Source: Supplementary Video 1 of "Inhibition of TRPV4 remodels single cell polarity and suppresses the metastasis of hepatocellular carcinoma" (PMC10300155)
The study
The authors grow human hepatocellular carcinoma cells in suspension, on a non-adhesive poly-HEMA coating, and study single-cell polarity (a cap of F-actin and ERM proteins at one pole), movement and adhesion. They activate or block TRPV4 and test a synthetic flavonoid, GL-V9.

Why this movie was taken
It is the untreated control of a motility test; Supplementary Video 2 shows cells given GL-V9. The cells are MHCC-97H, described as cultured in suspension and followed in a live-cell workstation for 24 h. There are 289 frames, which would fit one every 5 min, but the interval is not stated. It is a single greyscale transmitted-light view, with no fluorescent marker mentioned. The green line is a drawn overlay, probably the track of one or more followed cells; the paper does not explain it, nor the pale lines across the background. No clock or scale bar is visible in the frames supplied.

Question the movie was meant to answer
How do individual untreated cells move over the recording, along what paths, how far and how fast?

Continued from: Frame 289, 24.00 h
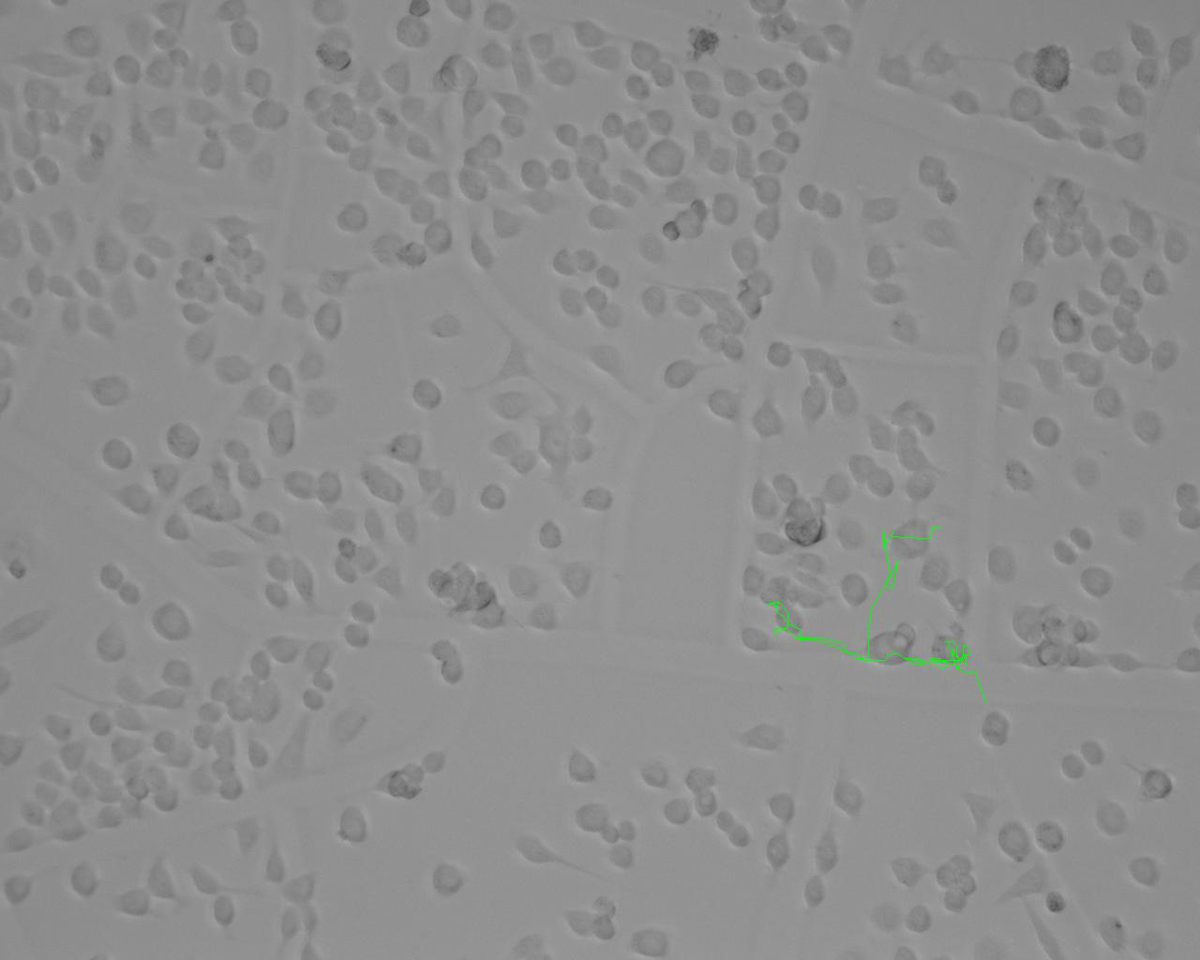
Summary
Hepatocellular carcinoma cells deprived of matrix balance cortical tension, which rounds them, against weak attachment to neighbours and surface. They sink onto the coating by about 0.25 h and collect into clusters by 1.75 h. These stay reversible: clumps pack, open and exchange members throughout, so contacts are probably loose and stacking explains much apparent compaction.

The first cell flattens at about 1.1 h and crawls off its partners by 2.9 h. From about 5 h more cells hold oval or spindle shapes, and by 24 h many are tapered or angular with thin tails. They have probably gained weak anchorage, although sharper focus also makes it easier to see. The cells proliferate as well. Probable divisions appear from about 6 h, the clearest at 8.50, 12.58, 14.50 and 23.50 h; one of these, at 14.50 h, seems to reverse. Detectable cells rise from about 280 at 2.42 h to about 475 at the end, partly through unstacking. Some cells condense and crumple, probably by apoptosis.

Rounding and spreading remain interchangeable, so polarity is mostly transient. TRPV4, calcium, F-actin and ERM proteins were never visible; their involvement here is inference.

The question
The movie answers it partly. Between 2.4 and 12.4 h, cells that could be followed moved a median of about a third of a cell diameter net in 2 h, a tenth of them by 0.7 or more, with no shared direction. The tracked cell drifts first, then jiggles with little net travel until about 10 h. It then flattens and advances six to seven diameters by about 16.7 h, roughly one per hour and partly along a pale line, and stalls among neighbours. From about 18.8 h it reverses, retraces about two diameters, and after 20.4 h turns off the line for about four more, reaching nearly one and a half per hour. The branch is almost certainly the same flattened cell.

Jitter inflates the drawn path, and its tip runs ahead of the cell body. One track, with no scale bar or stated interval, cannot give population speeds; the treated movie has 577 frames, also at an unstated interval, so rates cannot be compared.

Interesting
First, cells anchor on a supposedly non-adhesive surface within about an hour, yet a panel enclosed by pale lines in mid-field stays empty at 5.92, 14.50, 19.58 and 24.00 h while its surroundings fill. The coating may be uneven, so measured motility may partly reflect local grip. I am confident of the pattern, not its cause. Labelled poly-HEMA, surface profiling and integrin blockade would test it.

Second, cells divide while rounded and barely attached, but one daughter pair merges into a single large cell about one and a half hours after furrowing. Human hepatocytes become binucleate by such late furrow regression (PMC11090133). Weak anchorage might favour it by giving daughters little traction to pull apart. I am fairly confident of the merging but not of binucleation. Nuclear and membrane labels, on adhesive and non-adhesive surfaces, would test this.

Third, clusters repeatedly collapse and reopen, and two sisters stack and then part, suggesting weak cadherin cohesion that might let single cells escape. My confidence is moderate. Three-dimensional imaging with membrane and E-cadherin labels, plus calcium chelation or myosin inhibition, would test it.

